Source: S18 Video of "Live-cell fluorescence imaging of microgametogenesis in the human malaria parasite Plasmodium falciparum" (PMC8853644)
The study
The authors set up live widefield fluorescence imaging of male gametocytes (microgametocytes) of P. falciparum, strain NF54, as they turn into male gametes after activation in ookinete medium at room temperature, and use it to look at cells treated with inhibitors.

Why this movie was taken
It is one of several movies of cells treated with 1294, a compound that inhibits the parasite kinase CDPK4 (10 µM, 3 h at 37°C before imaging). SiR-tubulin (magenta) labels microtubules, Vybrant DyeCycle Violet (blue) labels DNA, and WGA-488 (green) labels the host red blood cell membrane. Single panel; each frame is a 2D maximum intensity projection of a z-stack (0.2 µm steps, 100x objective). In the general protocol, fluorescence was taken in short runs of up to 10 frames, alternating with brightfield, during about the first 10 min after activation. The exact frame times and scale of this movie are not given.

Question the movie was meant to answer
In a cell treated with 1294, what happens over time to cell shape, microtubules, DNA and the host red blood cell membrane?

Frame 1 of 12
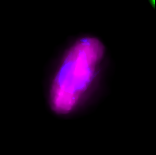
The cell is a *P. falciparum* microgametocyte, which matures inside a red blood cell and is drawn out into an elongated form by microtubules and membrane plates beneath its surface. In the mosquito, a temperature drop and xanthurenic acid activate PKG and calcium signalling. The cell then rounds up, replicates its DNA three times through rapid spindle-driven mitoses, builds eight axonemes in the cytoplasm, leaves its host cell and releases flagellated gametes. CDPK4 is one of the kinases that relays the calcium signal; in the rodent parasite *P. berghei*, it is needed to start DNA replication, to assemble the first spindle and for axoneme motility (PMC5457135). Blocking it with 1294 asks which of these events still proceed without it.

Here the gametocyte is still elongated with blunt ends, a little over twice as long as wide, so rounding is not complete. SiR-tubulin fills its length and shows no coiled axonemes. This need not be an intact subpellicular array: in mature gametocytes that array is already being taken apart and leaves short tubulin remnants (PMC8789139, PMC9419145). The DNA forms one central mass, as expected of a single nucleus; a small separate speck of DNA dye at one tip is too isolated to interpret. Tubulin is brightest over part of the DNA, which could be a nuclear microtubule structure or, in this projection, tubulin overlying the nucleus. WGA gives no signal on this cell although a neighbour, probably a red cell, is labelled in the same field. Loss of WGA staining is a recognised sign of egress (PMC4194377), so the host membrane has probably already gone, though poor labelling of this one host cell is possible.

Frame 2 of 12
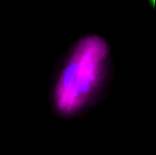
The gametocyte has not progressed visibly toward a gamete. It remains elongated with blunt ends and keeps its length and width, so whatever holds this shape, remaining subpellicular microtubules or the membrane plates beneath the surface, has not visibly given way. It has shifted slightly relative to the labelled neighbour, as a loose cell would. The DNA is still one central mass with no sign of separating lobes. The faint margin around it is weaker and the speck at the tip has all but disappeared, so that speck was probably not a second nucleus. Nothing here suggests genome replication, though DNA content cannot be judged by eye from a projection.

The brightest SiR-tubulin patch over the nucleus is smaller and more broken up, and total tubulin signal is about a twentieth lower. Early loss of microtubules could do this, but so could bleaching or a small tilt or focus change, and one interval cannot separate them. The patch keeps its place relative to the DNA, which fits either a nuclear structure or overlying cortical tubulin. No coiled axonemes have appeared, and WGA still does not outline the cell.

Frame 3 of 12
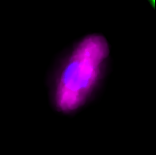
The gametocyte still holds its elongated, blunt-ended form. It keeps its length, with tubulin running into both ends, and is slightly narrower, so rounding has not advanced. The brightest SiR-tubulin over the nucleus is a single patch, but it has shrunk again and total tubulin signal has fallen a little further. A fall across the whole cell, with the shape unchanged, fits bleaching of the probe better than dismantling of a scaffold, although microtubule loss is not excluded.

This tubulin continues past the edge of the DNA toward one end of the cell. *Plasmodium* mitosis is closed, so a spindle should stay within the nucleus. The continuity therefore leans toward cortical or cytoplasmic tubulin crossing over it, although overlapping structures in a projection could look the same.

The DNA remains a single central mass. Its outline is tighter again, as its faint margin continues to fade; dimming of the dye explains this as well as condensation would. There are still no separating lobes or coiled axonemes, and WGA does not outline the cell.

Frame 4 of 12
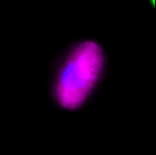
The gametocyte may be starting to round up. It is about an eighth shorter than in the last frame, both ends have smoother curves, and the outline is closer to an oval. It is broader than in the last frame, but hardly broader than at the start. Rounding normally accompanies loss of the structures beneath the surface that hold the cell long, so this would suggest that they are loosening even with CDPK4 inhibited. A cell tipping out of the image plane would also look shorter in a projection, so the change needs to persist or grow before it counts as rounding.

Tubulin still fills the cell, and its brightest patch remains along one side of the DNA, extending past it toward the same end. Keeping that place while the cell shortens does not settle whether the patch is cortical or nuclear. The DNA is still one mass without separating lobes. No axonemes are evident, the new tubulin speck being too small and isolated to interpret, and WGA still shows no host membrane around the cell.

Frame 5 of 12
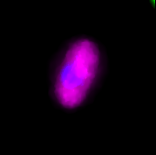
The gametocyte has not rounded any further. It is still about as short as in the last frame, but it is no wider, and one end looks slightly narrower instead of more curved. A cell losing its subpellicular scaffold should broaden as it shortens, so the possible rounding I raised last time is now weaker, and tilt remains a good explanation. The whole cell has turned slightly, probably passively.

The brightest SiR-tubulin patch turned with the cell and still lies along the same side of the DNA, reaching past it toward the same end. This suggests a stable structure anchored within the cell, but both cortical microtubules and a structure tied to the nucleus would behave this way. The isolated tubulin speck is gone, so it was not the start of an axoneme.

The DNA remains one mass with no separating lobes, and WGA still does not outline the cell.

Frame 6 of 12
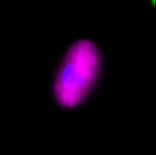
The gametocyte still shows no clear step toward gamete formation. It keeps the same length and width as in the last frame and remains an oval with tapered ends, so whatever shortened it earlier has not continued. This leaves rounding possible without establishing it.

The microtubule picture is also nearly unchanged. The brightest SiR-tubulin patch is somewhat narrower and runs more clearly along the cell's long axis, but tubulin at the cell margins is almost as bright as before, so there is no sign of the cortex being stripped. The lengthwise orientation fits cortical or cytoplasmic tubulin, though a nuclear structure is not excluded. A small roll or focus change could account for the difference.

The DNA keeps its position beside the patch as one mass, with no separating lobes. The area over which it can be seen has shrunk steadily since the first frame, to about half. Tubulin signal has also declined, so bleaching of both probes is the simplest reading; condensation or focus could contribute. There is no rise in DNA signal of the kind replication might give, although the projection does not measure content. No coiled axonemes are evident, and WGA still does not outline the cell.

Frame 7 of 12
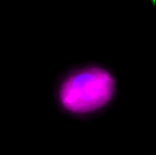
The gametocyte now appears to be rounding up: it is about a fifth shorter and about an eighth wider, and has become a plump oval. Length and width have changed in opposite directions, as in a cell that rounds at nearly constant volume. Tilt alone would shorten the projection without broadening it, so loosening of the structures that hold the cell long is now the better explanation, although a roll could add some width. Rounding is therefore probably under way despite CDPK4 inhibition, but is incomplete. The change is abrupt compared with earlier intervals, and the cell has also turned by about 45° and moved while its neighbour stayed almost in place, so a longer gap probably separates these frames.

The DNA and tubulin turned with the cell. The two bright SiR-tubulin regions, one beside and over the DNA and one at the opposite end, match a stronger and a weaker region already present, so they need not be newly separated spindle poles. Total tubulin signal has hardly changed, so their brightening probably reflects the same tubulin crowding into a shorter cell, not new microtubule assembly. The DNA, now partly masked by tubulin, shows no clear division. No coiled axonemes are evident, and WGA still does not outline the cell.

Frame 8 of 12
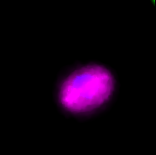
The gametocyte keeps its plump, oval form, so the shortening and broadening of the last interval have lasted, which strengthens the case for rounding with CDPK4 inhibited. It does not round visibly further, however. The long axis is only slightly more tilted, consistent with passive turning, and enough microtubule support may remain to keep the cell from becoming a sphere.

The two bright SiR-tubulin regions now look better joined, forming an uneven band along the long axis across the DNA. This further weakens any reading of them as separating spindle poles. The band reaches well beyond the DNA toward one end, so at least that part is probably cortical or cytoplasmic microtubules; a nuclear component where it crosses the DNA remains possible. DNA signal shows on both sides of the band, as in the last frame, most simply because tubulin masks the middle of a single nucleus. No coiled axonemes are evident, and WGA still does not outline the cell.

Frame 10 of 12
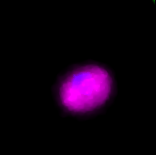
The gametocyte is rounding a little further. Its long axis is about 4% shorter while its width is kept or slightly greater, so it is now a broad oval, about 1.3 times as long as wide. This continues the direction of the earlier shortening and supports incomplete rounding with CDPK4 inhibited, but the step is small enough that a slight tilt could produce it.

The SiR-tubulin band has also dimmed where it crosses the DNA, leaving several small bright patches there, while the region at one end stays bright. Microtubules coming apart as the cell rounds could look like this. However, the cell's overall contrast between bright and dim tubulin has not increased, and similar fading reversed earlier, so a change of focus or a small roll is at least as likely. The patches are not arranged like a spindle or coiled axonemes.

With less tubulin over it, the DNA can be followed between its two formerly separated parts, which supports a single masked nucleus over a divided one. WGA still does not outline the cell.

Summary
After activation, a *P. falciparum* microgametocyte normally rounds up, losing what is left of its subpellicular microtubules, replicates its DNA three times using nuclear spindles, builds eight axonemes and leaves its red cell. CDPK4 relays part of the calcium signal behind this program, and 1294 inhibits it here. The movie gives no times, so I use frame numbers.

In frames 1 to 3 the gametocyte was a little over twice as long as wide, with tubulin along its length and one central DNA mass. It was about an eighth shorter by frames 4 to 6, with no lasting gain in width. Between frames 6 and 7 it became a plump oval, a fifth shorter and an eighth wider, and turned by about 45°. By frame 10 it was about 1.3 times as long as wide, and it stayed so to frame 12. Tubulin brightened in two regions as the cell shortened, with almost no change in its total, and these regions remained to the end. The DNA signal faded steadily. No coiled axonemes, resolved spindle, separating DNA masses or flagellated gametes appeared.

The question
Shape is clearest: the cell shortens and broadens (frames 1, 5, 7, 10), so substantial but incomplete rounding can probably proceed with 1294, although tilt may contribute to the shortening. This agrees with *P. falciparum* lacking CDPK4, whose males become spheroid but form no flagella (PMC8561384). Microtubules redistribute from a lengthwise pattern to two uneven bright regions without forming visible axonemes (frames 3, 7, 12); whether any lie inside the nucleus is unresolved. An untreated cell from the same study shows a sharp spindle bar and then rod-like bundles, which this cell never shows. DNA stays most consistent with one undivided nucleus, partly masked by tubulin. Its fading is probably bleaching, since another treated cell whose shape stayed nearly constant fades similarly; replication was not measured. The host membrane was probably already gone: WGA labels a neighbour but never this cell, and absence of WGA is a recognised sign of egress (PMC4194377). The movie cannot show when it was lost, and poor labelling of this host cell is not excluded. One treated cell cannot show that 1294 caused the arrest.

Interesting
First, rounding looks stepwise, with most broadening between frames 6 and 7. The structures holding the cell long might give way past a threshold, but an unrecorded gap is at least as plausible, because the cell also moved and turned there while its neighbour stayed almost in place. Confidence is low. Rounding may also vary: another 1294-treated cell stays about 1.6 times as long as wide throughout its movie. Evenly timed imaging of many cells with three-dimensional length and volume measurements would test this.

Second, bright tubulin persists in the rounded cell, strongest at one end and near the DNA (frames 7 to 12). It could be leftover subpellicular microtubules, a stalled spindle or pooled tubulin; mature gametocytes are known to keep monomeric or short tubulin remnants after the array is disassembled (PMC9419145). SiR-tubulin, a taxane-based probe, might also stabilise microtubules. I am fairly sure of the persistence, but not its identity. In *P. berghei* lacking CDPK4, no spindle or axonemes were seen early after activation (PMC8789139), which makes a stalled spindle less likely. Expansion microscopy with nuclear-envelope, centrin and kinetochore markers, including cells fixed without the probe, would separate these.

Third, the visible DNA lies toward one side of the rounded cell (frames 7 to 12). The nucleus might remain tethered to the cortex, but rotation and tubulin masking could create this, so confidence is low. Tracking a nuclear-envelope marker in three dimensions, with and without microtubule depolymerisation, would test it.

